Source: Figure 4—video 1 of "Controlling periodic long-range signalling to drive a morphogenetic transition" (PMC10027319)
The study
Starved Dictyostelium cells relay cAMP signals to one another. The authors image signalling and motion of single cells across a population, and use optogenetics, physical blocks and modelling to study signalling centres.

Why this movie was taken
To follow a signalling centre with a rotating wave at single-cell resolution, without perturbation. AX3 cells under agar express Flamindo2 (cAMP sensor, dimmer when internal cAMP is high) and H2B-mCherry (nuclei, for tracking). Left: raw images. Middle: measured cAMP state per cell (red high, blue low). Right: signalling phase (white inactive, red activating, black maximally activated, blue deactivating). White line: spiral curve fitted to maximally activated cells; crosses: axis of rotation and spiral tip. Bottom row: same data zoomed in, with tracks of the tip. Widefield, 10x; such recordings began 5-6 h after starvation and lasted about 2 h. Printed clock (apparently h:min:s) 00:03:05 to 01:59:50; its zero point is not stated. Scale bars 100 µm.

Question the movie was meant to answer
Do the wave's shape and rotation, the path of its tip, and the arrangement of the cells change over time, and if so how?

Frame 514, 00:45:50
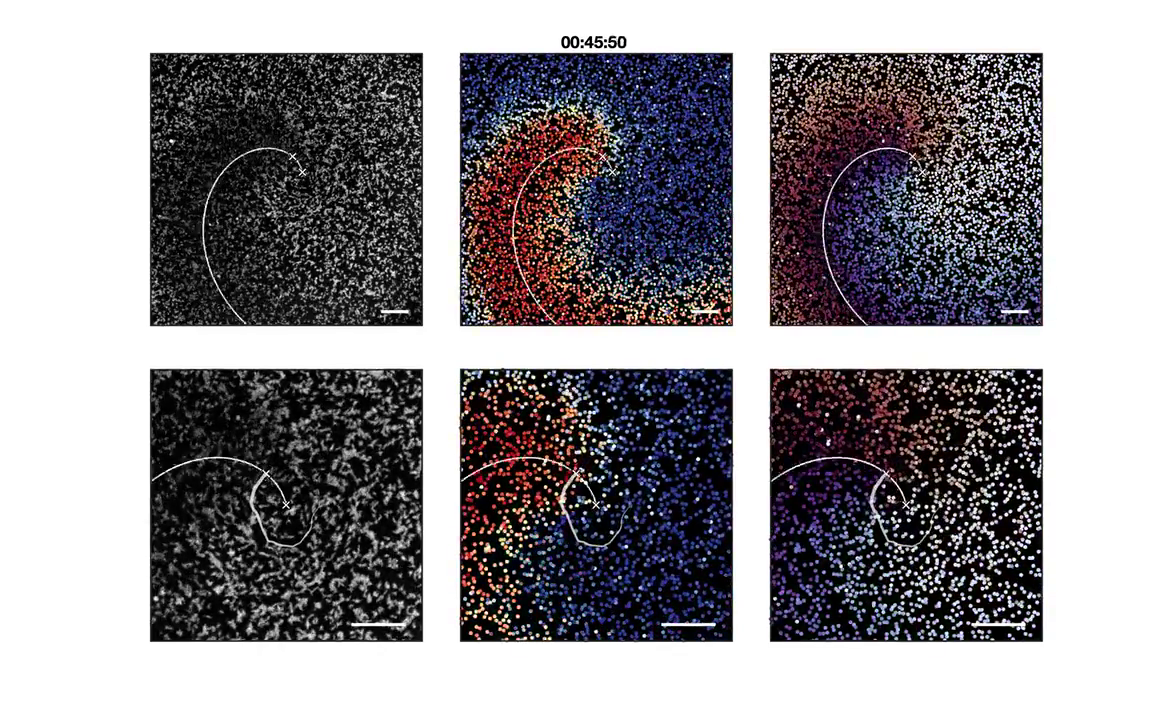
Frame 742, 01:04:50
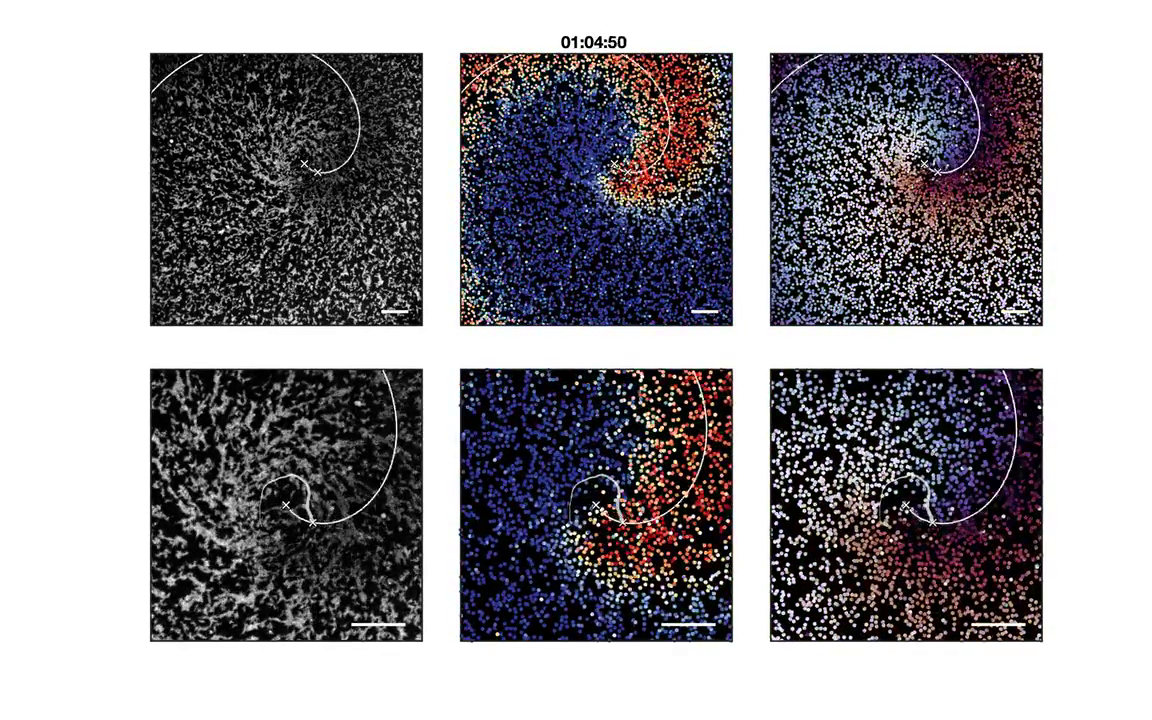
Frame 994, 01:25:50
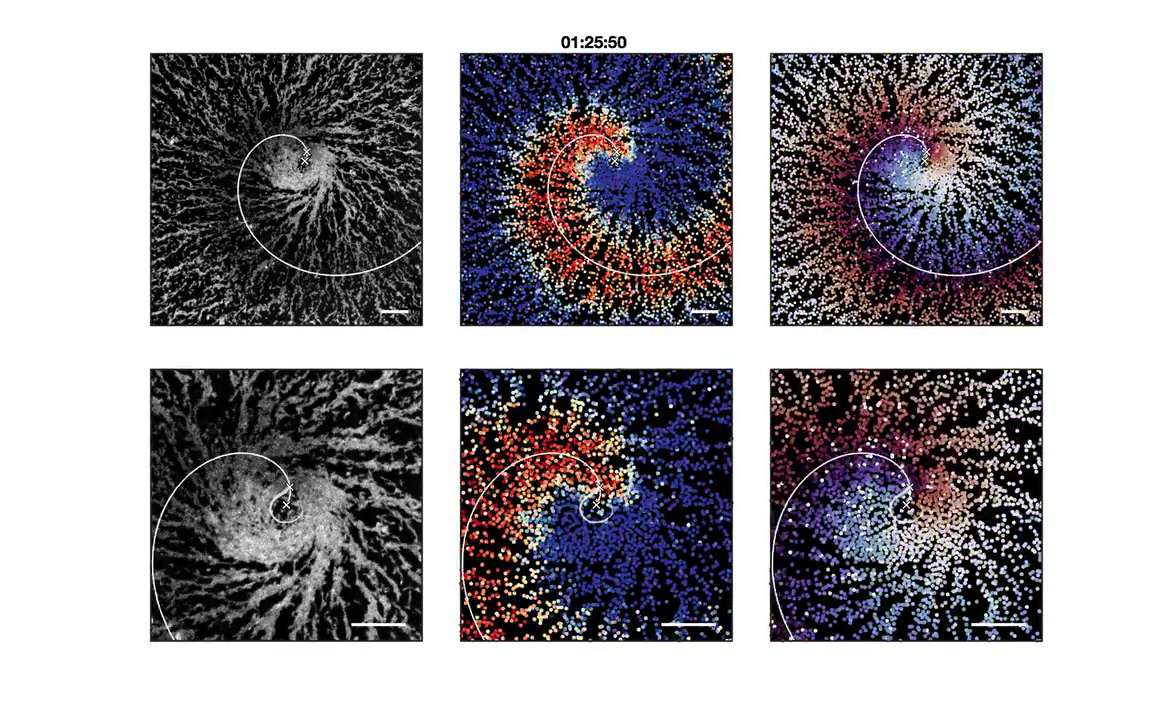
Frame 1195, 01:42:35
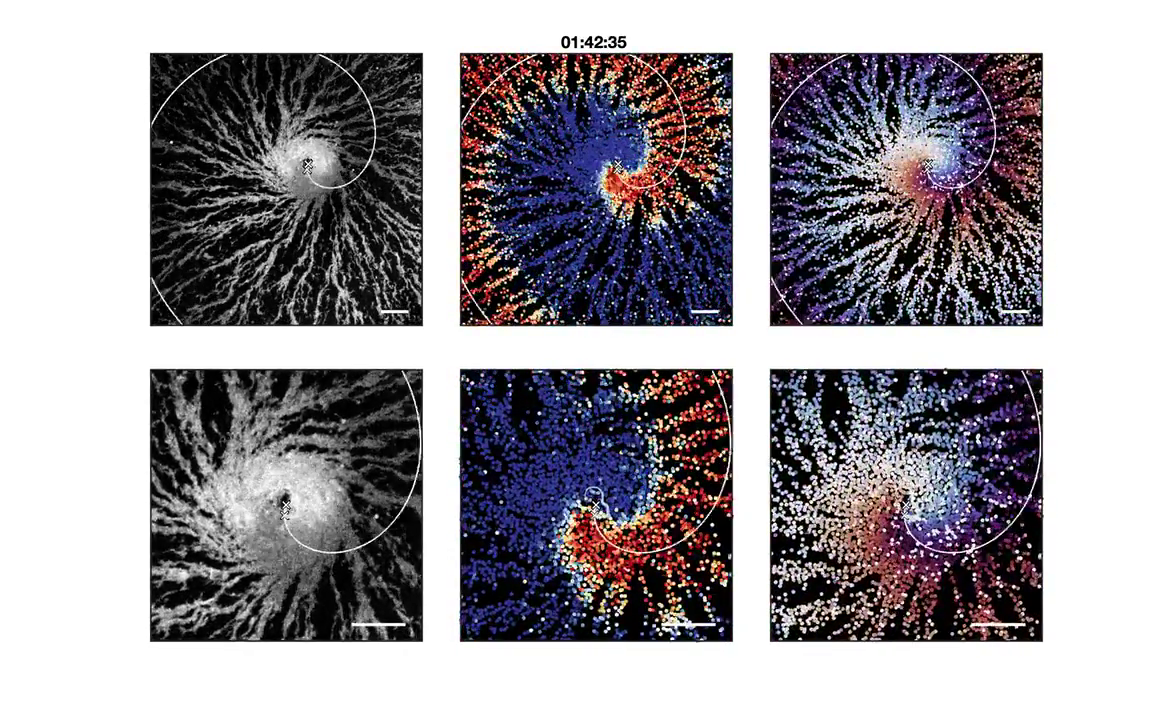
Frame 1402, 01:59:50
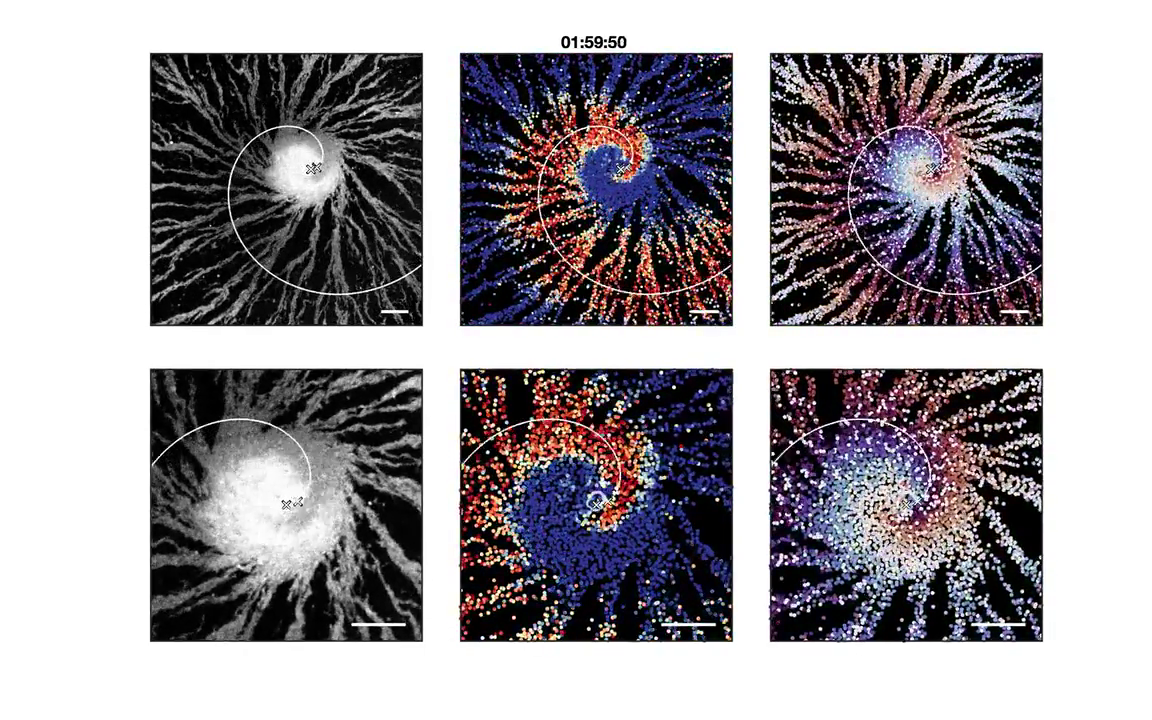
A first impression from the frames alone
The mound appears to cycle faster than the streams it drives. Earlier measurement: a turn takes about 3.5 min near the axis but 3.7 min farther out at the end. The last frames show the high-cAMP tongue in the mound narrow and curled, while the outer arm is broad. One rigidly rotating spiral cannot keep two periods, so extra phase must accumulate between centre and outside. Inference: either a speeding-up signal is travelling outward with a delay of more than one turn, or the outer streams will eventually skip beats because they recover too slowly.

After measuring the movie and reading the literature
Mound beats faster while its waves slow down
In the last ten minutes of this movie the centre of the aggregate cycles slightly faster than the streams around it, yet no beats are lost: every wave still reaches the streams, and each takes longer than the last to get out of the mound.

A starving Dictyostelium aggregate is paced by a rotating cAMP wave. The first reader noticed that near the end the mound seems to cycle faster than the streams it drives, and suggested either a speed-up delayed by over a turn or future dropped beats.

What is not tested comes first: the reason the wave slows in the mound, and anything after the movie ends.

The period difference is real in this movie. At 112-120 min the period rises from 3.43 min at 44 µm from the axis to 3.76 min at 374 µm, and the outside is slower in 24 of 24 angular sectors. It survives moving or fixing the axis and appears in the raw images, though one half of the raw sectors lost the last beat and did not show it. It is new: before 106 min the sectors show essentially no gap, so it rests on one or two beats. It recurs in one of two repeats: video 3 shows it in 24 of 24 sectors, video 2 does not.

No beats are dropped. Long gaps occur in 0 of 205 radius-by-sector bins, while a beat deleted from synthetic data is obvious. Nor is the outside more than a turn behind; the lag is 0.68 turn.

How can two periods coexist? Partly the streams carry beats emitted earlier. This fixed delay accounts for about half of the gap at 112 min and a third to a half at 114-115.5 min. The rest is growing transit time. Crossing 44-107 µm takes twice as long at the end as at 78-87 min (0.37 to 0.74 min), while 144-374 µm is unchanged (1.12 to 1.11 min). In all three movies the inner transit time roughly doubles and grows proportionally more than the outer one, but streams are fully spared only here: they slow by a fifth in video 3 and by half in video 2.

A cautious reading is needed. In this movie the slowing before 106 min is confined to the innermost band, where the geometry of the spiral tip may contribute; the next band slows only in the last window.

The source paper plots the late tip-period change and spiral tightening and links slower waves to shorter periods. It does not compare radii within one aggregate. The nearest other paper I opened reports faster cycling in loose mounds as a stage. Most of the finding is therefore the expected result of a changing source and a tightening spiral; selective slowing in the mound is possible but unproven.

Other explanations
1. Pure propagation delay of a speeding centre. For: right direction, outer periods follow the inner rise, and it covers about half of the gap at 112 min. Against: it covers a third to a half at 114-115.5 min, and beat-aligned periods still differ by 0.27 min on the last beat. About 10% as the sole cause.
2. Delay of more than one turn (first reader). Against: 0.68 turn in main, 0.85 in video 3; only video 2, which has no final gap, reaches 1.07. About 2%.
3. Streams skip beats. Against: 0 of 205 bins in main with a working positive control. Under 3% within the record; later skipping is untested because the movie ends.
4. Independent mound and stream oscillators. Against: smooth gradient and phase locking. Under 3%.
5. Artefact of axis drift, end smoothing or display. Against: axis shifts, sector-wise intervals and raw intensity agree. For: one raw half did not show it. About 5%.
6. Tip geometry or front curvature produces the apparent inner slowing. For: in main the slowing before 106 min is only at 44-107 µm. Against: the paper's core radius is nearly flat near 20 µm after 1.5 h, and 107-185 µm transit also ends longer in 3 of 3 movies. About 35% as a substantial contributor.
7. One period-speed relation everywhere (source paper). For: video 2 slows throughout. Against: in main central period rises 3.67 to 3.96 min at 80-106 min while inner speed falls. About 30% as sufficient.

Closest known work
PMC10027319 (source; opened, passages and figures): nearest. Same: tip acceleration, spiral tightening, slower waves at shorter period. Left as new: period and transit time compared by radius at the same time within one aggregate.
PMC6345914 (opened, passages): cAMP period 5.62 min in early aggregation, 2.47 in loose mounds, 4.70 in tight mounds. Same: mounds can cycle faster. Differs: compares stages, not a mound and its own streams.
PMC6478855 (opened, passages): waves persist in streams, mounds and slugs, about 200 µm/min in slugs; mutant streams carry wave packets. Differs: no mound-to-stream gradient in the passages read.
PMC4938087, PMC2699541, PMC6408547 (abstract openings only): related wave periodicity and spiral models.
Siegert and Weijer 1995 (cited by the source on multi-armed mound spirals): not opened.

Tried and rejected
Phase at 44-74 µm before about 70 min is meaningless because those radii lie inside the early tip path; only times after 74 min were used there. Raw-image sector counts miss beats in sparse streams. Raw analysis of video 2 failed through phase slips, and the main odd-sector raw half lost the last beat. The first synthetic control had the wrong rotation direction and was redone. Figure 10-video 1 gave unusable phases because axis and scale were guessed. The block movie was not quantified. Video 2 showed sector gaps up to 6.8 min in a check, in 2 of 183 bins.

